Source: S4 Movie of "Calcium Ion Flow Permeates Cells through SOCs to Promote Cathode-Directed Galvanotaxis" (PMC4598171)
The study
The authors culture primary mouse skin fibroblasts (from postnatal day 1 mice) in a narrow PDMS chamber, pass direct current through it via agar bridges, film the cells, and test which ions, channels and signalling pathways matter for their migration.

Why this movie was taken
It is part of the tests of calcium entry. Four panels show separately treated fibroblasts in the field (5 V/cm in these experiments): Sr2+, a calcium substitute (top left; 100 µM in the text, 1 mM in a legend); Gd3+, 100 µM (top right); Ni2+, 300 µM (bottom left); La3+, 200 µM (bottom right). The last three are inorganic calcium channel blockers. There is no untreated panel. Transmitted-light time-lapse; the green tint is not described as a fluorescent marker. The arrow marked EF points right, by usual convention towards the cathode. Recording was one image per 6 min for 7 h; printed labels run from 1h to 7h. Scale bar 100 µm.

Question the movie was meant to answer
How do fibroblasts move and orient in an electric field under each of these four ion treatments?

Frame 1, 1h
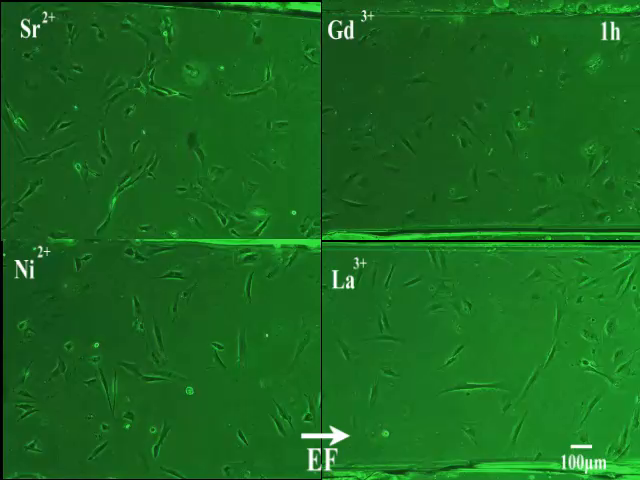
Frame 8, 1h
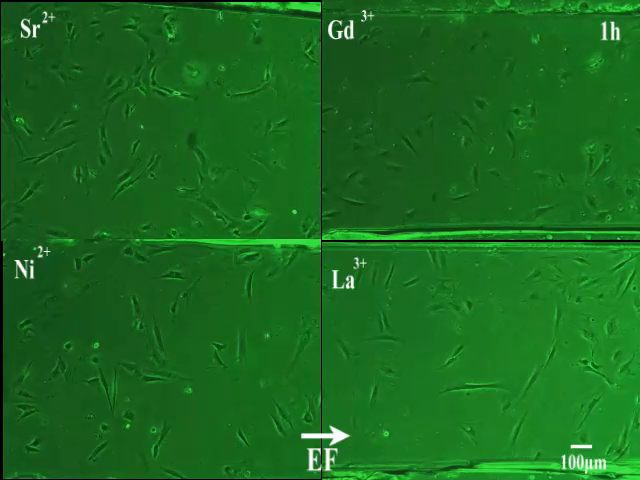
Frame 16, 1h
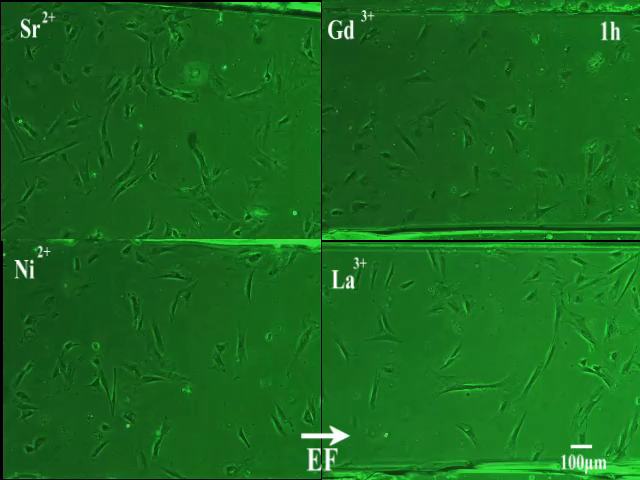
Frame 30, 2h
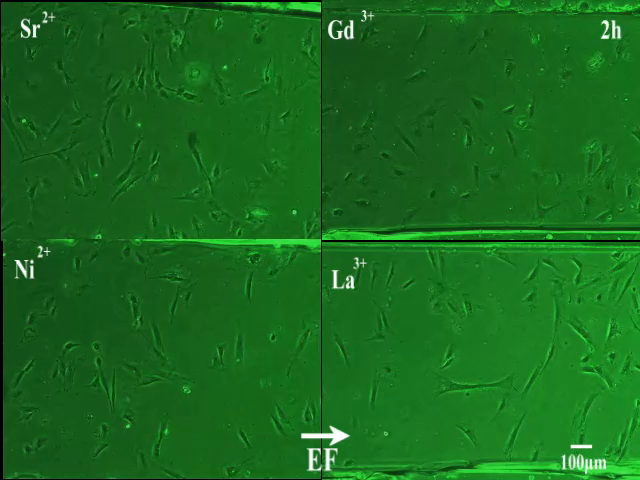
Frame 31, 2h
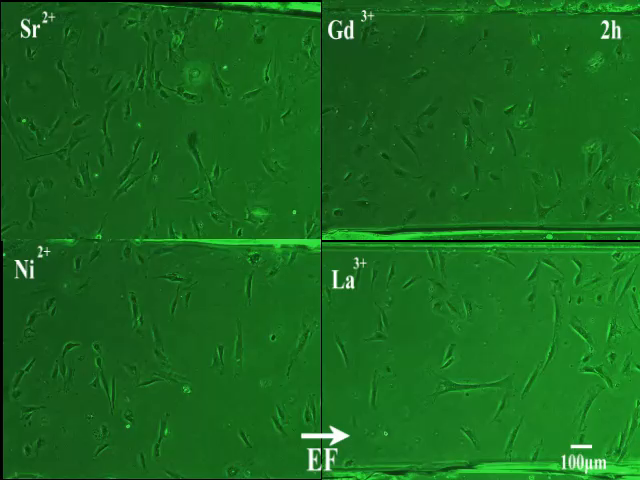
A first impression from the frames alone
A very long La3+ cell stays parallel to the field for the whole movie while its neighbours lie across it. Seen: the cell fans out at both ends into a dumbbell, later narrows its anode-facing end and grows a fluctuating flank lobe, but never rotates or travels. Inference: it experiences one of the largest end-to-end voltage differences in the movie, so voltage drop alone does not enforce turning. Two strong, competing end adhesions may trap it in tension.

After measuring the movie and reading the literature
Long cell slowly loses its along-field shape
One very long skin cell lying along an electric field did not hold that shape: over seven hours it lost or thinned its field-facing arms and grew side flaps, but unlike the other along-field cells measured it had not yet come to lie across the field when filming ended.

The tests that would settle the cause (nuclear, adhesion or tension markers, cutting one end) cannot be run on this unlabelled film, and the length test that could be run was inconclusive.

Cells in a steady electric field often end up lying across it. The first reader picked out a very long fibroblast in La3+ that seemed to stay along the field for seven hours, and proposed that strong adhesions at both ends trap it.

Part of this holds. The cell, roughly 370-450 um long, lies within a few degrees of the field for about three hours and its body hardly travels. It is also an exception: of 13 near-parallel objects segmented in the four panels, 12 score as lying across the field by frame 76, 3 of them already at frame 16, and the focal cell never does.

But it does not stay parallel. With thin arms excluded its body changes from 82 by 25 pixels to 39 by 33, aspect ratio 4.3 to 1.3. A texture score checked on synthetic shapes moves from -0.92, along the field, to -0.18, almost no preference. The body does not swing round; its old axis is dismantled. The upper anode-side horn becomes a filament and parts around frames 88-91, leaving its tip in place to the end. The cathode-side arm becomes a thread whose full severing is unresolved. Lobes grow from both flanks. Compression refreshes every 15 frames blur timing and probably exaggerate the fan-out at frame 16.

This resembles a slow, unfinished form of ordinary turning. In untreated S1, 1 long cell followed by eye collapses to a compact body and then extends across the field within about 3.5 h. With the focal cell masked, the La3+ panel ends as aligned as the other three. Against this, the focal score never turns positive, so a non-aligned endpoint is not excluded, and long parallel cells or arms persist for hours in S3 and S6. Length may contribute: the focal cell is the longest, yet objects nearly as long turned.

The source paper already says blocked fibroblasts reorient, inferring loss of cytoskeleton facing the electrodes and rebuilding across the field; Fig. 4 plots only speed and direction. In the nearest opened paper, PMC3608730, 3T3 cells turn by sending out perpendicular protrusions first.

A permanent trap is therefore unsupported. Strong anchorage as a cause of delay remains possible but untested. What is left as new is small: one cell that leaves an arm tip behind and is still unaligned at seven hours.

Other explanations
1. Permanent tug-of-war trap (the reader's). For: body straight about 3 h; the only 1 of 13 never scoring across. Against: both arms lost or thinned, axis vanishes. 0.07 as a lasting trap; a transient delay fits the best explanation.
2. Length (voltage drop) itself delays turning. For: the focal cell is the longest real object segmented (60 px by this method) and the only one not flipped. Against: objects of 58 px (Sr2+) and 55 px (Ni2+) flipped by frames 46 and 76; overall rho 0.32, p 0.27, n=14, a value that includes the scale-bar artefact; La3+ rho 0.74, p 0.26, n=4, also including it, so not usable. Inconclusive, 0.2.
3. Two overlapping cells. For: length, granular anode-side body. Against: one mass at the end, no boundary or division seen. No nuclear stain. 0.1.
4. La3+ blocks reorientation. Against: rest of the panel goes 0.42 to 0.95, Sr, Gd and Ni end at 0.85-0.86. The panel looked slow only with the focal cell included. 0.05. La3+ slowing this one cell is untested.
5. Degenerating cell losing arms. For: granular final body. Against: lamellae still spreading at 7 h. 0.12.
6. Artefact. Explains the abrupt fan-out at frame 16 only. 0.03 for the main change.

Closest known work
Nearest: PMC3608730 (opened by passage). 3T3 cells at 5.5 V/cm reorient over about 2 h, first sending out perpendicular protrusions (time constant 40 min). Same: axis change by side protrusion. Differs: no La3+, no very long slow cell; searching it for 'fragment' found no shed ends. Left as new: one long cell that parts with an arm tip and is still unaligned at 7 h.
PMC4598171 (source, opened): the same end loss and perpendicular rebuilding, inferred for the population; no individual cell.
PMC2702840 (opened by passage): only 56% of calvarial osteoblasts perpendicular after 5 h at 5 V/cm, so unfinished turning is ordinary; but it reports Ca2+-dependent adhesion redistribution and elongation.
PMC12193095 (opened by passage): model; perpendicular alignment cited as common.
PMC11980103 (opened by passage): 3T3 retraction on the new anode side within minutes of field reversal.
PMC11473597 (not opened): migrasome review; abandoned retraction-fibre material, identity here unknown.

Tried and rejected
Segmentation in a check merged neighbours; a check gave no output, repeated as a check. An apparent La3+ panel delay vanished when the focal cell was masked and the region widened. A check's tracker jumped to another cell at frame 22 and from frame 31 on, so later S1 turning was read by eye; its S1 bar reading (20 px, cropped) was not used, the bar being about 46 px by eye in a check. Length against turning time: no significant relation, underpowered, windows fixed at the frame-16 outline so moving cells may be replaced by others. Searches for arm shedding during field reorientation (titles and abstracts only) gave no direct match.

